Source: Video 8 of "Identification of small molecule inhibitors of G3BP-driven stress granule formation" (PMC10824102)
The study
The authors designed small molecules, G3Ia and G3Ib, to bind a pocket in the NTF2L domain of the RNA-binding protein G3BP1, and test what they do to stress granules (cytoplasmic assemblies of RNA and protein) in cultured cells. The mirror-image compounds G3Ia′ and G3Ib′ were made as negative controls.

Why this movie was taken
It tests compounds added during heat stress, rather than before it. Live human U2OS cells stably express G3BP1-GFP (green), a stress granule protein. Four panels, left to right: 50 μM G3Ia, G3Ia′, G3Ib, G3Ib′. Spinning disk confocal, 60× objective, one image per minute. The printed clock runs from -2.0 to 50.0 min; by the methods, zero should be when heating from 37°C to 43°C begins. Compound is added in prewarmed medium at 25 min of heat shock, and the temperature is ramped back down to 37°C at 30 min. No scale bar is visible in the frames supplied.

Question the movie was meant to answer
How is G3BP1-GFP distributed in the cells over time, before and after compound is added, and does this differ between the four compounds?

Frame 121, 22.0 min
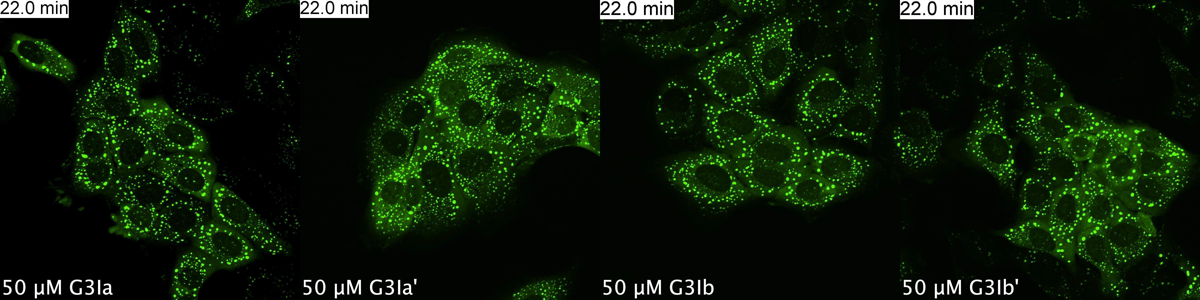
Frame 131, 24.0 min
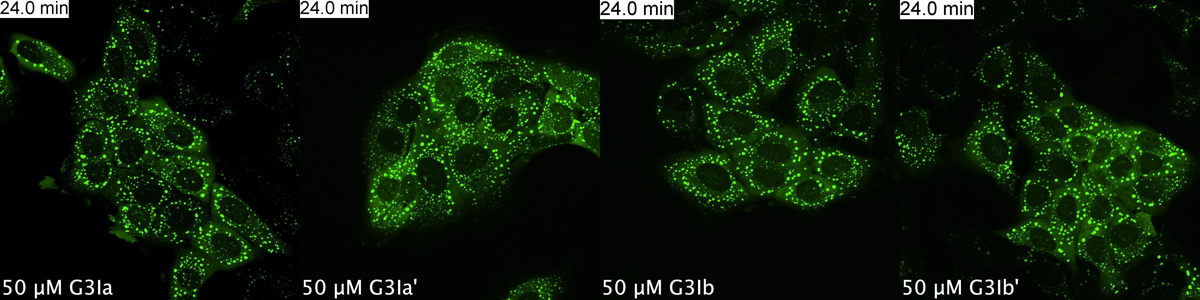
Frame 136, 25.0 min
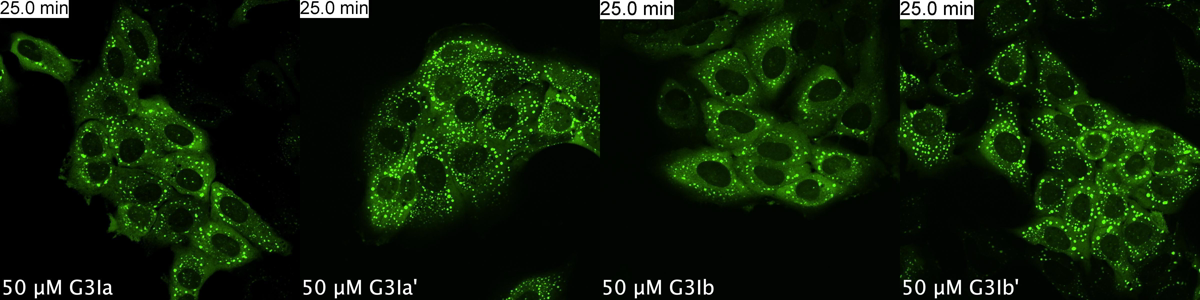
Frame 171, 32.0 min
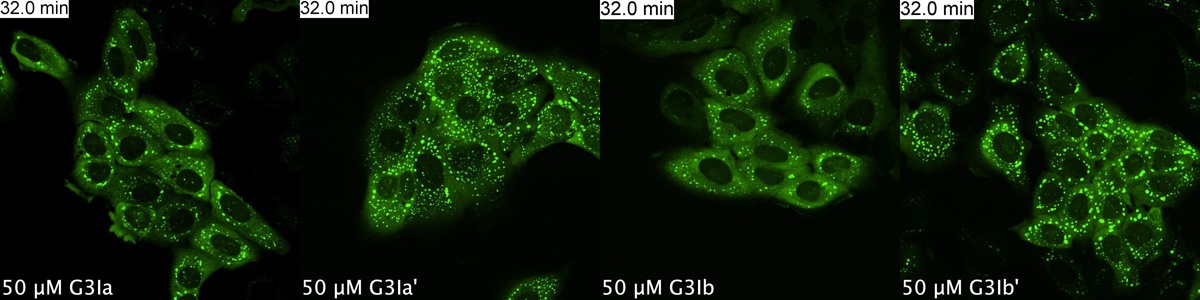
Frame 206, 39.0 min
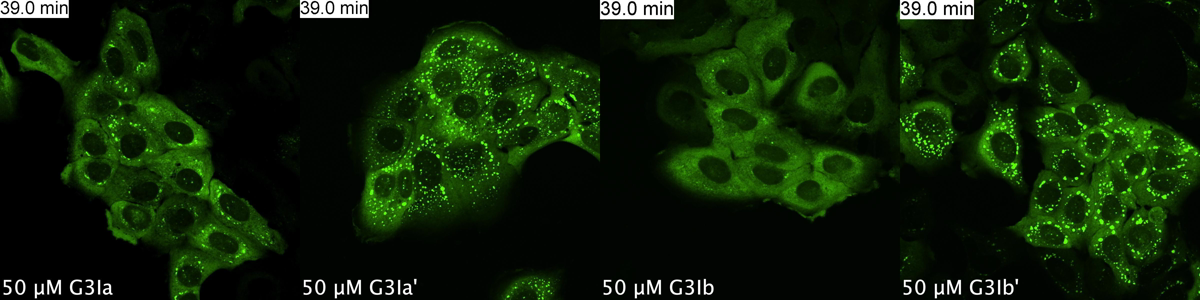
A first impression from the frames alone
Granule loss under heat is a fast drop followed by a pause, with slight recovery in G3Ia cells. In both active groups, most loss appears in the first frame labelled 25 min. Granules then hold until cooling, and G3Ia granules at 27 to 29 min look more distinct than at 25 min. Simple progressive inhibition would predict a continued fall. Inference: a fraction of the network may not need the NTF2L pocket, or the cell may settle at a new balance. Incomplete occupancy, or a brief local excess of compound before mixing, could give the same curve.

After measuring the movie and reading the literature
Drug quickly shrinks heat granules, then nearly stalls
A drug that blocks a docking pocket on the protein G3BP1 removed about 40-50% of the heat-granule signal within one image in all 27 treated cells counted, then changed little until cooling; the paper already plots this curve, and a tiny recovery with one drug has no proven cause.

The tests that would settle mechanism (z-stacks, re-adding drug, a longer heat hold, pocket mutants) cannot be run on this movie. What follows is one field per compound.

Heat gathers G3BP1-GFP into granules in all groups. In the first image after drug, granule signal falls by more than 10% in 15 of 15 G3Ia cells (median -41%) and 12 of 12 G3Ib cells (-48%), against 0 of 12 and 0 of 20 cells with the inactive compounds, one of whose fields shifted sideways. The fast drop is real.

The pause holds for G3Ia, flat over the next five hot minutes (tiles +2%, interval -4 to +8). It does not hold fully for G3Ib: all 12 cells lose a little more (median -11%). Loss accelerates on cooling, in 14 of 15 and 12 of 12 cells.

The slight G3Ia recovery is visible but small. From 25 to 27 min signal rises in 14 of 15 G3Ia cells, by a median 6.5%, versus 0 of 12, 4 of 12 and 7 of 20 elsewhere. By 30 min only 8 of 15 remain up in signal, though area stays slightly higher. Spot number falls throughout, and a dimmer background makes granules look clearer. Granules did not sharpen, so refocusing is not shown, but a plane shift shared by one field is not excluded. The paper's multi-field curve shows G3Ia declining here, so I do not accept regrowth.

Why do granules remain? Drug given before heat also leaves a low plateau (Fig. 3F), which favours a new balance. Against it, the multi-field residues keep drifting down. In lysates 50 uM G3Ia leaves nearly half of Caprin1 bound and G3Ib much less, the same order as the granules left (Fig. 2F). I infer incomplete displacement as likeliest. A pocket-independent fraction is also plausible, since G3BP1-RNA condensates ignore G3Ib (Fig. 2H). Purified three-component condensation is almost fully blocked (Fig. 2G), against the first reading.

Video 7 repeats drop and stall under arsenite. G3Ia signal then rises 49% in 33 of 36 tiles, G3Ib 12%, controls 2-4%. Fig. 4B plots this without comment. Continued stress may be enough, and nuclear dots brighten too, so the cause is open.

The paper states the immediate partial loss and plots the full heat curve. I found no other report of a pause or rebound, within the limits of abstract searches. The main finding is already in the source paper.

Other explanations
Some overlap, so values do not sum to 1.
1) Incomplete partner displacement/occupancy (about 45%). For: Fig. 2F and 3C. Against: active Kd is over 100-fold below the enantiomers' 75.5/44.5 uM; Fig. 2G near-complete block. Untested in cells.
2) Network fraction not needing the pocket (about 25%). For: G3BP1-RNA condensates persist with G3Ib to 166 uM (Fig. 2H). Against: cells still respond between 20 and 50 uM, so saturation is not shown.
3) Brief local drug excess or thermal pulse on addition (about 20%, for a minor part). For: 5x solution at 47 C was pipetted in; 14/15 G3Ia cells rise after 25 min, as relaxation of an overshoot would. Against: G3Ib cells rise in 0/12; inactive compounds show only small dips.
4) Focus/stage shift as cause of the G3Ia rise (about 45%); of the main drop (under 5%). For: intensity jumps at addition in all panels; cells in one field are not independent. Against: granules do not sharpen; drop is enantiomer-specific and in multi-field Fig. 4C.
5) True early G3Ia regrowth under heat (about 10%). For: 14/15 cells up. Against: spots fall, rise fades by 30 min, Fig. 4C shows decline.
6) Single-phase continued inhibition (under 5% as sole account). For: G3Ib continues falling. Against: two clearly different rates.

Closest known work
PMC10824102 (source, opened): same experiment and the same curve in Fig. 4C; what is left is only naming the two rates and the per-cell G3Ia wobble, plus the undiscussed Fig. 4B rise. PMC13036192 (2026 review, opened in part): restates partial 79-82% inhibition and dissolution at 50 uM and the gap between in vitro affinity and cell dose; passages read do not mention pause or rebound. PMC10871250 and PMC10170197 (abstracts only): Caprin1 binding at the pocket/NTF2 domain in granule assembly or competition; no acute drug kinetics in the abstracts.

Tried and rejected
My first draft called the G3Ia rise flat; the per-cell count corrects this to a small transient rise in 14/15 cells of one field. Lasting regrowth under heat is still not supported. A subpixel-shift tile analysis gave false control changes from interpolation blur and was replaced by whole-pixel shifts. A general 'pause in both drugs' was narrowed to G3Ia, because G3Ib falls in 12/12 cells. Searches for two-phase or rebound kinetics found none, but cover titles and abstracts only.

